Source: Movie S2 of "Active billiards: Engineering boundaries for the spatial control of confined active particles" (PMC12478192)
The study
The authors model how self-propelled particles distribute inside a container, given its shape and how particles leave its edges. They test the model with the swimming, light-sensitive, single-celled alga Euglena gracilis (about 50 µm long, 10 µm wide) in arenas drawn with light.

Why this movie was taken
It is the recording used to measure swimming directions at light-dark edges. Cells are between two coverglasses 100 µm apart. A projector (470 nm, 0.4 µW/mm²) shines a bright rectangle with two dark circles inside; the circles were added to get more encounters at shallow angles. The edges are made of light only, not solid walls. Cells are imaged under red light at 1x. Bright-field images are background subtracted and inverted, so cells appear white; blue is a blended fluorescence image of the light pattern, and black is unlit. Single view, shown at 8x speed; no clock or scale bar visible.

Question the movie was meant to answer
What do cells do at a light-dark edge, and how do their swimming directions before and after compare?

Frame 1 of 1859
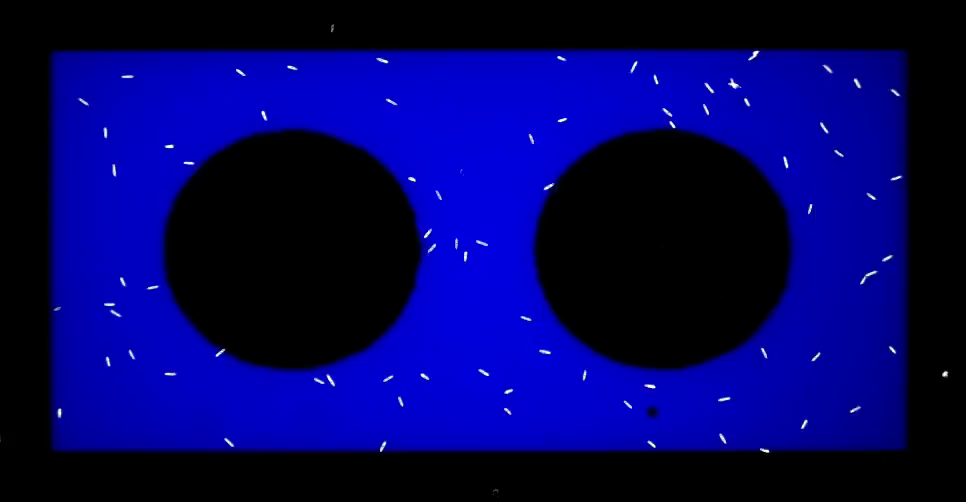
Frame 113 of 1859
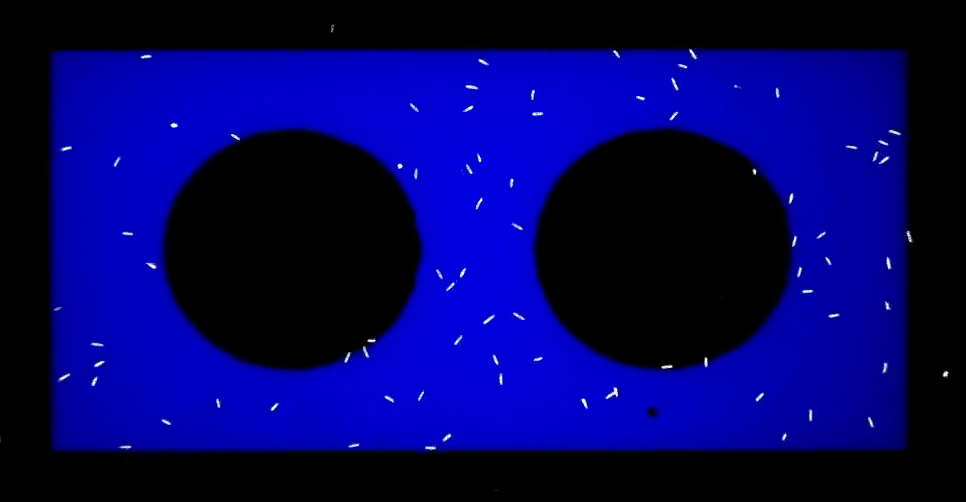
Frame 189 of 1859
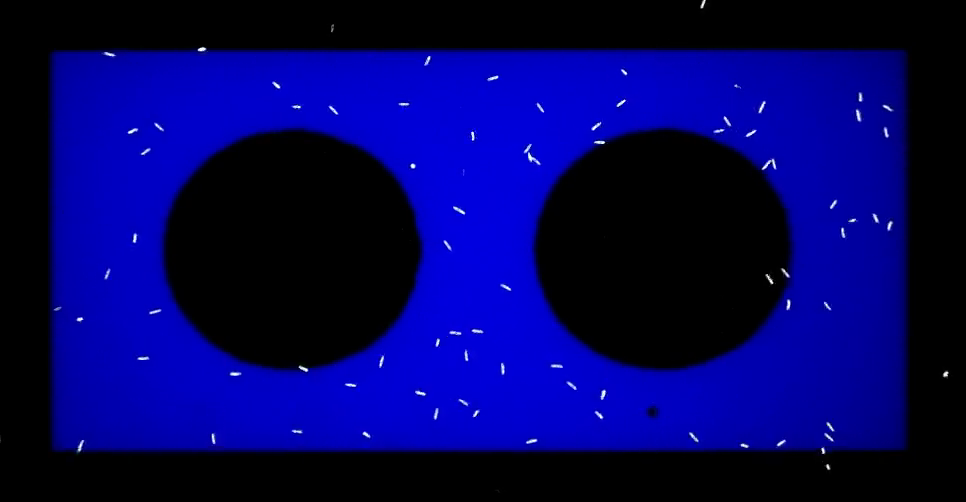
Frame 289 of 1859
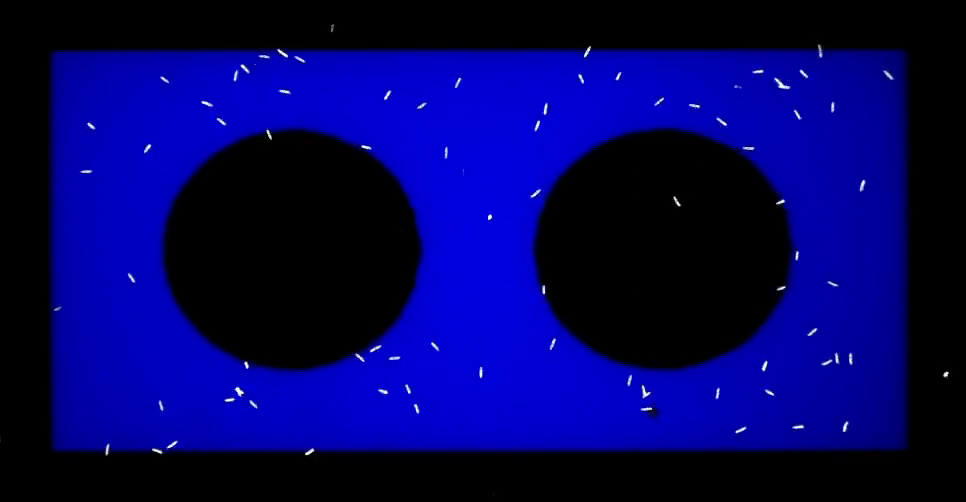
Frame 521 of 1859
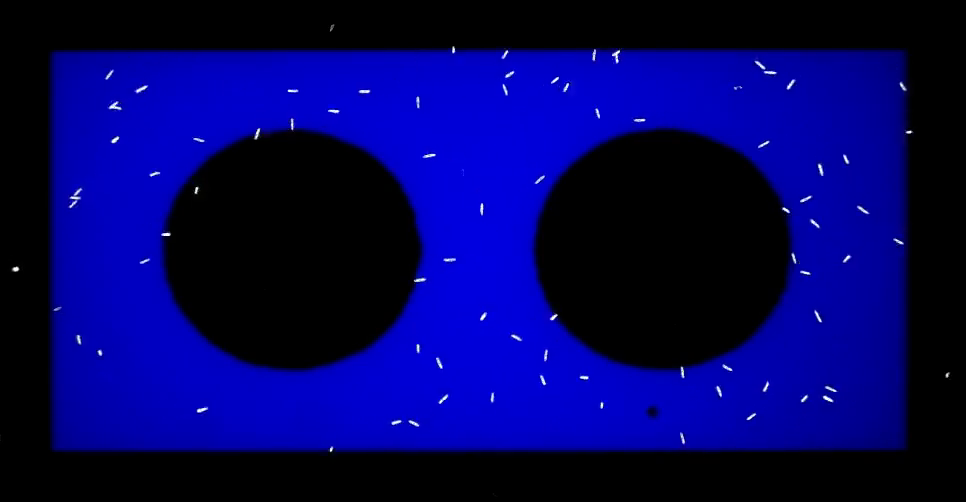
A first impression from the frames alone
Turning continues deep in uniform darkness, where no edge can trigger it. A cell lingered between about 1.5 and 3 body lengths inside the rim at changing body angles, ran about ten body lengths nearly straight, then paused and turned by more than a right angle about five body lengths from the rim before returning to light. Earlier tracking found sharp turns several times more frequent one to four body lengths into darkness than in the lit interior. A step-down response that outlasts its trigger, and random beat switching in darkness, are both reported in held cells. Which applies to free cells here is open. Either would act as a local search for the lost light.

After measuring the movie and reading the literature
Euglena keep turning after losing the light
In one of this paper's movies, Euglena swimming more than two body lengths outside a lit area broke off straight runs about 20 times more often than the same cells did in the light, and the first movie holds one clear example five body lengths from any edge.

The decisive test, a step of the whole field to darkness with turning followed over time, does not exist in these movies, and the decay that step memory predicts was not found. What follows is a shown behaviour with an inferred cause.

Euglena in a patch of light are expected to turn at the edge and swim back. Does a cell that slips through go on turning where no edge is near?

The described cell is real. It crossed the rim at about frame 167, zigzagged within three body lengths of it, ran ten body lengths almost straight, then stopped and turned by about 105 degrees at four to five body lengths' depth before returning to light. It was alone in the disc. The turn came about 17 s after light was lost (time scale inferred).

Movie S2 cannot carry the general claim. Beyond two body lengths it has 2 turns in 28 run steps from 6 tracks, not significantly more than the same tracks in light (p = 0.14). Beyond one length the excess is significant (6/63 against 9/456 in 9 tracks).

Movie S4, with wider dark surroundings, carries it. Runs beyond two body lengths ended in 48 of 374 steps (78 tracks), the same rate beyond four, against 23 of 3515 in lit interiors. In the 29 tracks seen in both, it was 14/123 against 3/513. Dropping the neighbour filter cuts the contrast to about sixfold. Tracks that arrived from outside turned in 9/158 dark steps and 4/485 lit ones (26 tracks), which argues against a poorly swimming subpopulation. Turns are visible by eye. S3 had 0 turns in 10 steps beyond two lengths, too few to judge; S1 was untestable.

The cause is untested. Tracks seen leaving light turned in 16/46 steps, those of unknown entry in 32/328, and the difference held at each depth. This favours a step-down response outlasting its trigger. Against it, known crossers showed no clean decline, and drifters kept a steady 0.08-0.10, as constant switching in darkness would give. Stray light is not excluded: S4 shows a faint halo.

The source paper describes rotation at the boundary; its Fig. S1 shows rejected tracks outside the edge, but no rate, depth or timing. The mechanism is largely published: held Euglena switch stochastically between beats after light-off, relaxing over about 24 s, and also switch in darkness (PMC11588070). What is left is a free-swimming case of a known response, measured well in one movie and illustrated in another.

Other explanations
1. Steady stochastic switching in darkness without a recent step: about 25% as sole cause. For: the near-constant 0.08-0.10 in unknown-entry cells. Against: known crossers turn about 3.5 times more; published free cells in darkness have longer mean free paths than positively phototactic ones.
2. Scattered light with noisy positive phototaxis: about 15%. For: 'uniform darkness' is unproven, the display is clipped in S2, and S4 has a halo falling from grey 42 at 3 px to 5 at 20 px (may be blur or compression); post-turn heading is inward in 79% of 33 turns beyond 3 body lengths and 61% of 23 at 1-3, though incoming headings also leaned inward and tracks leaving view were dropped. Against: turning does not fall with depth, and is similar swimming outward (11/65) and inward (28/182).
3. Low-persistence subpopulation (the paper's 8%): about 6%. Against: the contrast holds within tracks; 26 tracks that arrived from outside turned in 9/158 dark steps, then 4/485 after reaching light. Selection for reaching light should lower, not raise, the dark figure.
4. Tracking or selection artefact: about 4%. Without the neighbour filter the same-track contrast shrinks from about 20-fold to about 6-fold (46/335 dark against 55/2385 light, 68 tracks, >1 body length), because overlaps add false lit turns; the size of the ratio therefore depends on the filter, its direction does not.

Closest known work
PMC11588070 (opened, passages): nearest. Same species and low-light regime. Held cells switch stochastically between swimming and turning beats after light-off (back-relaxation 24 +/- 6 s, normal swimming after about 100 s), switch spontaneously in darkness; its model has the cell turn often in the dark; free-cell reorientation in darkness and in positive phototaxis was measured. Left as new: the turn rate of free cells by depth beyond a light edge, the same-cell light/dark contrast, and the crosser/drifter difference, in one movie.
PMC9986316 (opened, passages): free Euglena in a red circle surrounded by brighter light, the opposite arrangement; cites step-down adaptation of about 20 s (Matsunaga 1998) and polygonal-orbit relaxation of about 120 s (Tsang 2018), neither opened; no distinct orbits near the boundary.
PMC5325543 (abstract opening only): free cells, step-up responses to strong blue light, including running and tumbling; opposite trigger.

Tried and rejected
First detector missed the named turn because the cell slowed first; with it the main movie gave 3/64 dark (>1 body length) and the S4 same-cell test only 1/66 against 1/244 (15 tracks); replaced. S4 linking at 14 px broke tracks; relinked at 24 px. Counts without a neighbour filter inflate lit turning (S4 light 277/10157, against 23/3523 with it); the dark excess survives. Loss of outward runners at the frame border was corrected. Inward post-turn heading as proof of guidance was rejected. A decay with time since crossing was sought and not found. Only every fourth S2 frame was decoded, so roll-scale body angles are aliased and were not used. Not run: within-cell crosser/drifter test, and any whole-field dark step (no such movie).

